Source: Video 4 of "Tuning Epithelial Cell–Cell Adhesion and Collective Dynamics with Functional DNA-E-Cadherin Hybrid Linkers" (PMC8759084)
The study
The authors work with A431D cells, a human epithelial line lacking endogenous E-cadherin. The cells express SNAP-E-cadherin, in which the two outer extracellular domains (EC1 and EC2) are replaced by a SNAP-tag. Complementary DNA strands added to the medium bind this tag and are designed to link neighbouring cells. The authors test what such a link does in single cells and in cell sheets.

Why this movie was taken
It is part of the collective migration assays, in which a confinement is removed and the cell layer can move into free space. Left panel: SNAP-E-cadherin cells without linker. Right panel: the same kind of cells with the DNA linker (which linker strength is not stated on the movie). Transmitted-light images, no fluorescent marker shown. Coloured lines appear to be tracks of individual cells, the colours only telling tracks apart; the thin vertical line probably marks the starting edge. Printed clock 0.0 to 8.2 h, about 10 min per frame. Scale bar length not given.

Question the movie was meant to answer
How do cells at the edge of the sheet move relative to their neighbours, with and without the DNA linker?

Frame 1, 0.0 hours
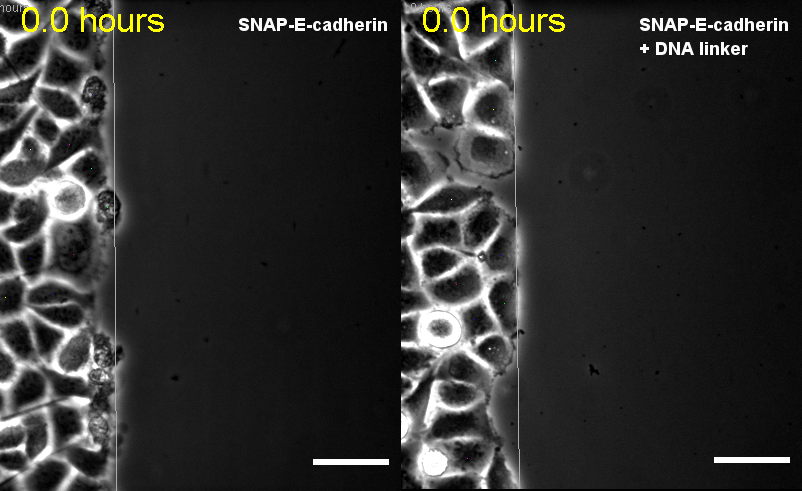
These are two epithelial sheets just released from confinement, each with a free edge facing empty substrate. In such sheets, edge cells normally extend actin-driven lamellipodia, grip the substrate through integrins and crawl outward, while cadherin junctions let them pull on followers and hold their neighbours. E-cadherin's outermost domain, EC1, makes the bond between cells, and its cytoplasmic tail connects through catenins to actin. Here SNAP replaces EC1 and EC2, so the receptor should not bind its counterpart on the next cell unless DNA bridges them; the tail presumably can still engage actin. The experiment therefore asks whether an artificial outer bond is enough to make edge cells move together.

At 0.0 h neither sheet has advanced, and the tracks are still single points. Cells pack side by side even without linker, so close contact alone does not show adhesion; crowding could produce it. Some edge cells already have thin, spread margins, such as the broad flat cell without linker and a ruffled cell beside a gap in the linked sheet, suggesting that protrusion is beginning. Bright, rounded cells in both sheets may be dividing or poorly attached. The granular bodies along the unlinked edge are probably dead or damaged cells, perhaps from removing the confinement.

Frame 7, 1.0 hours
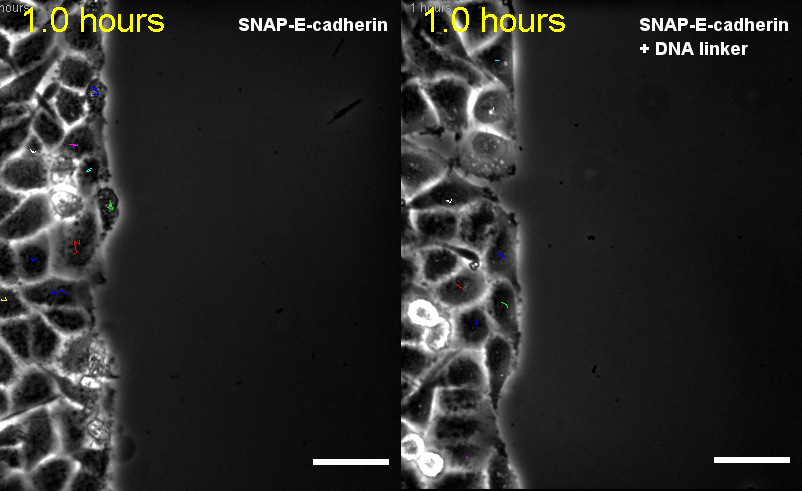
Over this first hour, the edge cells mainly spread rather than migrate. Tracks are short in both sheets, and neither front has advanced. In the linked sheet, border cells flatten against the substrate, and one stretches along the margin into a recess, probably through local actin protrusion and new integrin grip. The ruffled cell beside the gap spreads across it and by 1.0 h seems to touch the cells on the far side, so new contacts are starting there. Unlinked edge cells also show thin margins, so spreading does not require the linker, and coordination cannot be compared yet.

The fastest change is mitosis, and it occurs in both sheets. A round linked cell blebs violently by 0.3 h, lengthens by 0.7 h and becomes two rounded bodies by 1.0 h. In dividing cells, the contractile cortex can bleb at the poles while an actomyosin ring pinches the middle; apoptosis also causes blebbing, but the orderly pair favours division. The round unlinked cell divides more plainly: a dark band, probably aligned chromosomes, crosses it at 0.2 h, the cell lengthens at 0.8 h, and two bodies replace it at 1.0 h.

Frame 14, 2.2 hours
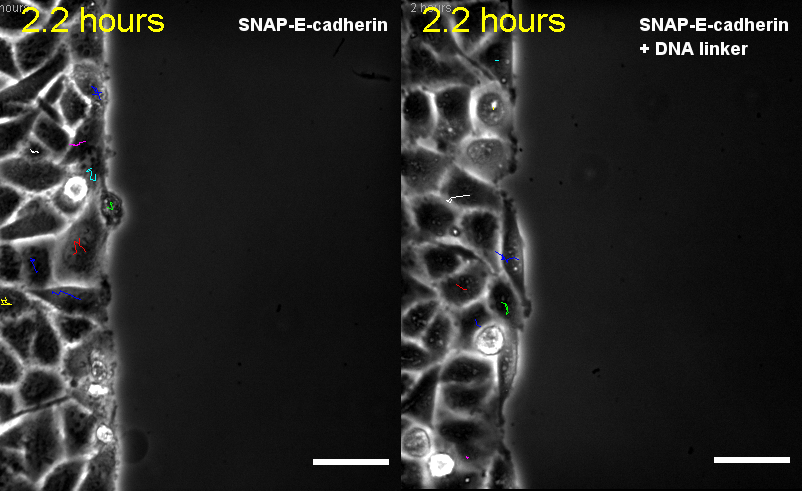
The linked sheet's border is remodelling more than it is advancing, and it seals its gap. The ruffled cell and the cells across from it broaden their contact, the outward notch between them closes by about 2.0 h, and only a small enclosed pocket is left at 2.2 h. Lower down, one edge cell narrows into a spindle along the margin between about 1.7 and 2.2 h, and another continues to thin and lengthen, while their neighbours stay in contact. Tension along the edge, perhaps actomyosin-based, could produce this, but so could crowding from behind. Beside the gap, another cell's body moves toward the margin from about 1.8 h. None of this yet shows that the linker transmits force. Unlinked edge cells remain near the starting line, with short tracks in varied directions.

Daughter cells respread unevenly in both sheets. One linked daughter flattens where it was born, while the other, still bright and round, is displaced toward the edge between 1.5 and 1.7 h; only one bright body is present there at a time, so this is most simply the same cell. Of the unlinked pair, one flattens by about 2.0 h and its sister stays bright and round, apparently resting partly on it.

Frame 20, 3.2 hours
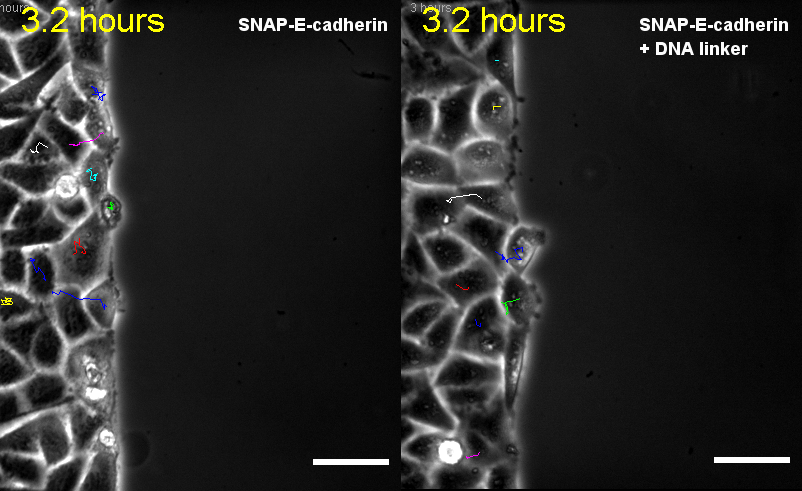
The linked sheet now begins local outward movement, as one edge cell turns from lying along the border to pushing away from it. From about 2.5 h this formerly spindle-shaped cell bulges outward; by 3.2 h it is shorter, thicker and tipped by a broad protrusion, probably actin-driven and newly gripping the substrate. Its lower neighbour extends a ruffled margin and shifts outward from about 2.7 h. The two stay close together, which would fit mechanical coupling through the linker, but independent protrusion into the same free space could look identical. The next cell down stays thin along the edge, so the whole front is not advancing together.

The unlinked front remains near its starting line, although two tracked cells behind it have moved up to the margin, so these cells can move without linker.

The linked sheet's displaced round daughter loses its halo within about 10 minutes, by 2.3 h, and a low, outlined cell with granular contents stays at that spot through 3.2 h. It has therefore most likely respread, while the unlinked bright daughter is still round.

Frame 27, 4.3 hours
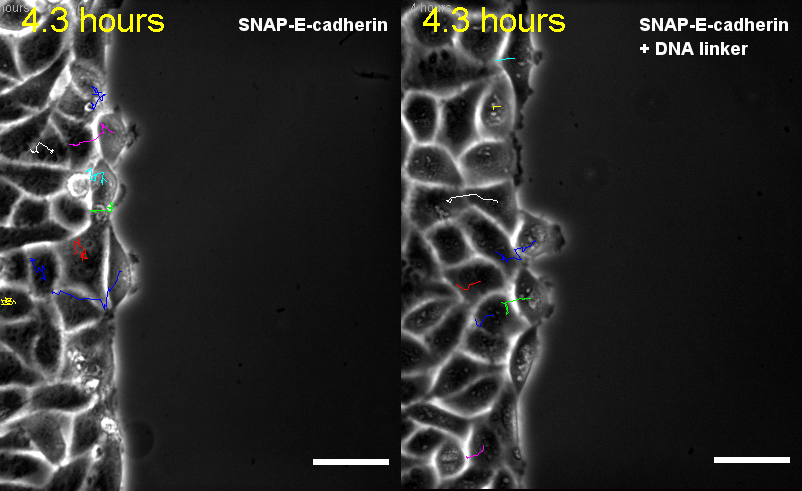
The unlinked edge is now exchanging neighbours. A cell that had come up from behind slides along the margin from about 3.3 h, slipping between its neighbour and the free substrate. By 4.3 h it is a broad wedge with a ruffled front, and the neighbour it passed no longer borders most of the open space there. Sliding past a neighbour this way is expected where contacts resist shear poorly, as these truncated cadherins should without DNA, though one event does not prove it. Higher up, another tracked cell that had reached the margin now spreads beyond it, so lack of linker does not prevent protrusion. A tracked granular body shrinks abruptly by 3.7 h and ends up between cells; it is probably debris or a dying cell, so its track need not report crawling.

In the linked sheet, the front is ahead on average. Its two leading cells extend further while their rears stay against the cells behind. The spindle cell below draws in its long lower tail within about 10 minutes, by 3.3 h, and thickens, probably by actomyosin recoil after that grip failed. The leaders keep their order along the edge, which fits coupling, but a free notch separates their fronts, so each probably drives its own protrusion. A bright round cell deeper in this sheet flattens abruptly after 4.0 h, probably respreading.

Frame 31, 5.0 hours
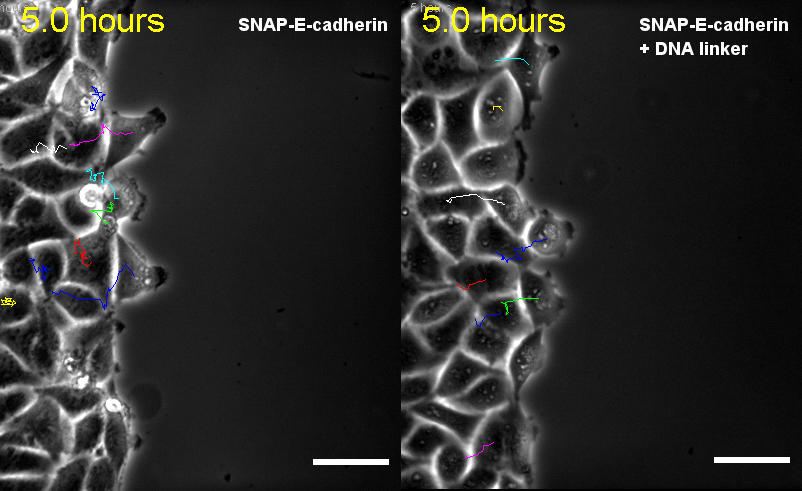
The unlinked edge cells have now polarised outward, each largely on its own. The upper cell that came from behind gathers its broad ruffled margin into one leading tip by 4.5 h, then stretches into a triangle; the wedge-shaped cell below follows suit by 4.8-5.0 h. Their concave sides and wide bases suggest actomyosin tension between grip at the tip and anchorage at the rear. Between them a third cell shifts outward behind a ruffled lamellipodium, yet open gaps separate all three fronts. Both triangular cells still touch cells behind, and one follower moves up behind the upper cell, but it could simply be filling space.

The linked front advances more modestly in this interval but at more sites. Its upper leader moves out with the tracked cell behind extending alongside, and the lower leader broadens; these keep their order, which fits coupling, though the notch between them persists. Neighbour relations are not fixed everywhere, however. A cell near one end of the edge pushes out and draws a thin tail along its neighbour's outer face, so that by 5.0 h this neighbour has lost most of its free edge. An edge cell can thus partly overtake its neighbour with linker too. Outward reach does not distinguish the conditions, since the furthest tips of both sheets have gone about equally far.

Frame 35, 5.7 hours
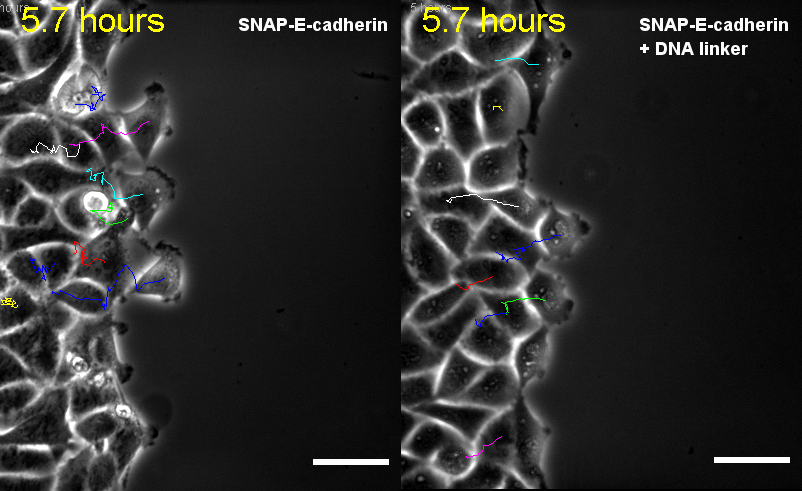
Without linker, an edge cell now lets go of its wide base. By 5.2 h the lower triangular cell abruptly narrows to a tapered rear; it then draws that rear outward and rebuilds a broad ruffled fan by 5.7 h. This resembles rear release, probably actomyosin recoil once substrate grip or a weak cell contact fails. A flat, ruffled follower stays against it and spreads into the vacated space, so the cell has not left the sheet, and part of the earlier "triangle" was probably this follower's lamella.

The upper leader trades its single tip for two, stretching parallel to the edge, while the middle cell crawls outward and narrows the gap between them. By 5.7 h the unlinked front, behind on average until about 5.3 h, has overtaken the linked one.

Linked leaders advance less in this interval and keep their rears. Tracked followers shift outward with them in unchanged order, which fits mechanical coupling, though at least one follower raises its own protrusion and is probably crawling actively. Near the end of this edge, the tail drawn along a neighbour's outer face now spans it, so that neighbour no longer reaches open substrate.

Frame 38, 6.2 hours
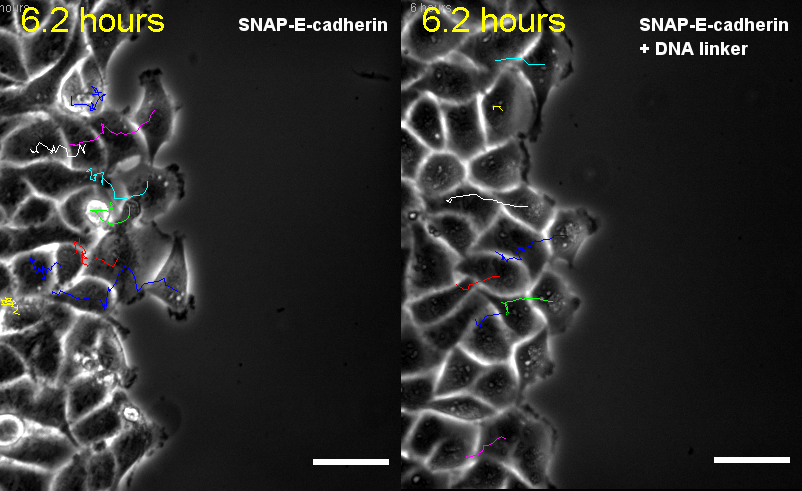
Without linker, the leaders are turning sideways rather than pressing steadily outward. The lower leader's fan splits into two ruffled tips by 5.8 h and is a wedge stretched along the edge by 6.2 h, probably because competing protrusions grip and pull in different directions. The upper leader also elongates along the edge, and the middle cell's path bends toward it. A small gap seems to open behind that middle cell, as weak contacts would permit. Yet the flat follower keeps pace with the lower leader and still meets its rear. Following evidently does not require DNA; this cell has its own ruffled lamella and may simply be crawling.

Linked leaders and trailing cells creep outward in unchanged order while border cells lower down broaden. This fits coupling, though independent crawling is not excluded.

Deep in the unlinked sheet, a cell rounds up at 5.8-6.0 h, probably entering mitosis, and by 6.2 h is slipping out of the imaged field.

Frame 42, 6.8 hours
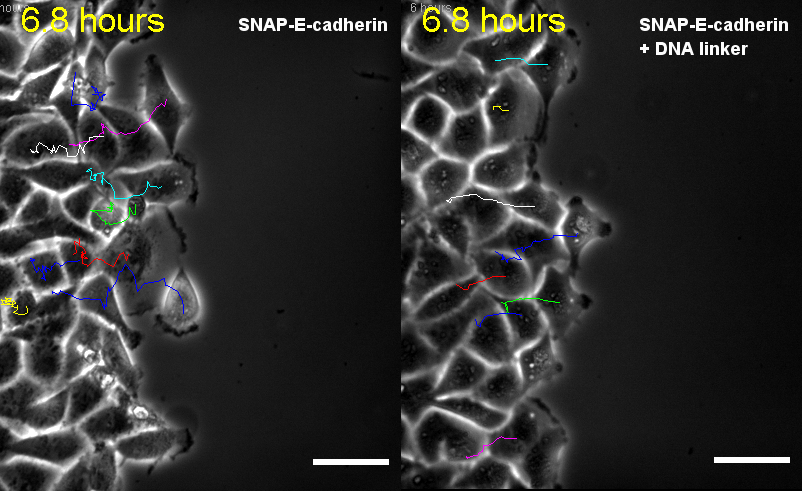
Without linker, the lower leader resolves its two competing fronts into one and turns along the edge. It keeps ruffling at its lower end while the upper end thins to a tail by 6.5 h, then shortens quickly after 6.7 h, leaving a compact teardrop. Actomyosin contraction with failing rear grip probably drives this. The follower spreads its own ruffled lamella where that tail had been, and the two seem to stay in contact, so they share a border while heading in different directions, as weak coupling would allow. The gap behind the middle cell appears to close, so it was not lasting separation. Further down, another unlinked edge cell pushes out a broad front from 6.3 h, so the advance is no longer confined to the first leaders.

Linked leaders instead draw into outward points, the upper one with a ruffled tip and concave sides, suggesting tension between its front grip and the cells behind. Its base stays in contact and its order with its followers holds, consistent with the linker carrying load, though substrate grip could do the same.

The daughter cell that had stayed bright and round behind the middle unlinked cell for over five hours flattens by 6.3 h, probably respreading at last. The deep round cell passes out of the imaged field, so whether it divides is unseen.

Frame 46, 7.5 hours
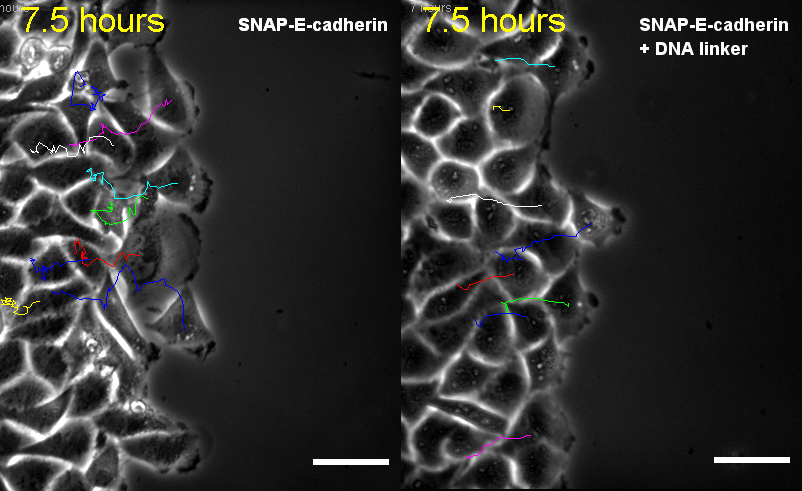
Without linker, the edge cells still take separate routes. The upper leader raises a ruffled lamellipodium on its outer flank by 7.0 h, then loses the lower tip that reached toward the middle cell by 7.2 h, while its body hardly advances. A new front probably outcompeted a weakly held one. A cell from behind spreads into the space between them, so neighbours at the edge are still changing. The middle cell crawls outward on a narrowing rear, while the lower leader respreads from teardrop to wedge and keeps drifting along the edge, not outward. The flat follower fans outward beside it. Cells lower down the border also come forward, so the unlinked front gains ground although its leaders disagree in direction.

Linked leaders and tracked followers gain modest ground in unchanged order. The upper leader reaches farther while its base keeps contact, as load-bearing junctions would allow, though that load is not measured.

A cell behind the unlinked edge clearly divides: it is round by 7.0 h, shows a plate-like band, probably aligned chromosomes, at 7.2-7.3 h, and becomes two blebbing bodies by 7.5 h.

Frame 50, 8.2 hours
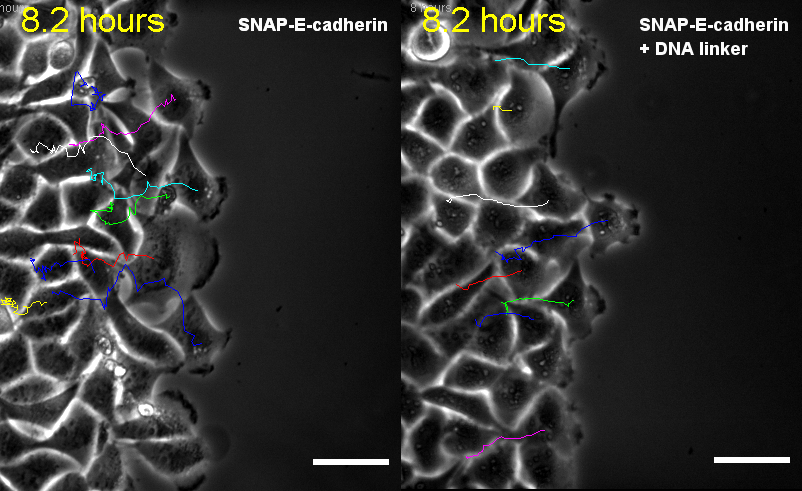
Without linker, neighbours keep changing places to the end. One tracked cell, already heading diagonally by about 7.3 h, runs on behind the border and arrives behind the middle cell, as low-friction contacts would allow. The middle cell reaches toward the upper leader and becomes triangular. The lower leader turns outward again, while a slender cell behind it thickens and pushes a ruffled front alongside. The division's daughters flatten and lose much of their halo by 8.0 h, consistent with respreading.

Linked cells mostly creep outward in unchanged order. The upper leader still touches the cells behind, and the lower one hardly moves. A bright round cell appears deep in this sheet by 7.8 h, probably entering mitosis.

By 8.2 h the furthest tips have advanced similarly, about 1.5 scale-bar lengths without linker and 1.7 with it, but the unlinked front has gone further on average (about 1.1 against 0.9) and ends up more even. Linked tracks nevertheless run straighter and more nearly parallel, even when the unlinked tracks that began on granular bodies are ignored. The DNA bond thus seems to improve coordination without speeding the sheet, probably by resisting sliding and carrying tension to actin. One field per condition and no force measurement leave this provisional.

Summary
Edge cells in both epithelial sheets crawl into free space, probably using actin-driven lamellipodia gripping the substrate. Truncated E-cadherin should not bond neighbours unless DNA bridges it; its tail could then pass load to actin. Until about 2.5 h, cells mostly spread and reshape at the border, and the linked sheet seals a gap at its edge. Linked leaders push outward by 3.2 h, and unlinked cells polarise outward by 5.0 h.

Unlinked leaders then split, lose or rebuild protrusions and turn along the edge (5.2-7.2 h). Some neighbours slip past one another: one cell takes another's place at the margin by 4.3 h, and one runs diagonally behind the border to 8.2 h. Linked leaders keep pointing outward, and tracked followers shift with them in unchanged order, although one linked edge cell draws a tail across its neighbour's outer face by 5.0-5.7 h. The linked front leads on average until about 5.3 h, then the unlinked one overtakes it. By 8.2 h the furthest tips are similar (about 1.5 scale-bar lengths unlinked, 1.7 linked), while the mean advance is about 1.1 against 0.9. Cells divide in both sheets: one in each near 1.0 h, and another behind the unlinked edge at 7.2-7.5 h. The linker therefore seems to affect coordination rather than the ability to move.

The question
The movie answers this partly. Without linker, edge cells move individually relative to neighbours: they change direction, slide and exchange places, although most stay in touch with the sheet. With linker, leaders and followers mostly keep their order and move outward more nearly in parallel, though at unequal speeds. From 4.0 h, straightness over half-hour steps (net distance divided by path, 1 being straight) averages about 0.96 for seven linked tracks and 0.77 for six unlinked ones, leaving out two tracks that began on granular bodies. Motion across the sheets agrees for the last two hours: alignment, where 1 means all one way, is about 0.8 with linker and 0.6 without. At 4.5-6.2 h alignment is about the same in both, and adjacent cells' deviations from the common drift are no more alike with linker. The clearest frames are 4.3 h (slipping past a neighbour), 6.8 h (an unlinked leader turned along the edge, linked leaders pointing outward) and 8.2 h (wandering, crossing tracks against straighter ones). There is one field per condition and no force measurement, so the movie shows a difference in direction-keeping but not that DNA bonds transmit tension.

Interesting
1. Unlinked cells still follow and touch their leaders, as the flat follower does at 5.2-6.8 h. Simple crowding, active crawling or residual adhesion could hold them. A431D cells are reported to lack classical cadherins (PMC4227875), and keratinocytes without E- and P-cadherin do not assemble desmosomes (PMC6066328), so mature desmosomes look less likely here, though not excluded. The contact is clear; the cause is a guess. Test: stain for junction proteins and watch sparse cells for scattering.

2. Linked leaders hold an outward front, whereas unlinked leaders split and turn (5.7-7.2 h). The bond may orient polarity by pulling at the rear. It does not abolish recoil or overtaking: a linked edge cell snaps in its tail at 3.3 h, and another covers its neighbour's free edge. Confidence is moderate to low, from few cells. Test: image Rac activity and traction forces, then release the linker mid-movie, for example with a displacing DNA strand.

3. Newly divided cells respread very unequally. In the unlinked pair, one daughter flattens within about an hour while the other stays round until 6.3 h; a linked daughter stays round until 2.3 h, after being displaced toward the edge. The round sister may have lost its place on the substrate to the first. Confidence in the sequence is fairly high, in the cause low. Test: label nuclei and membranes and image in depth.

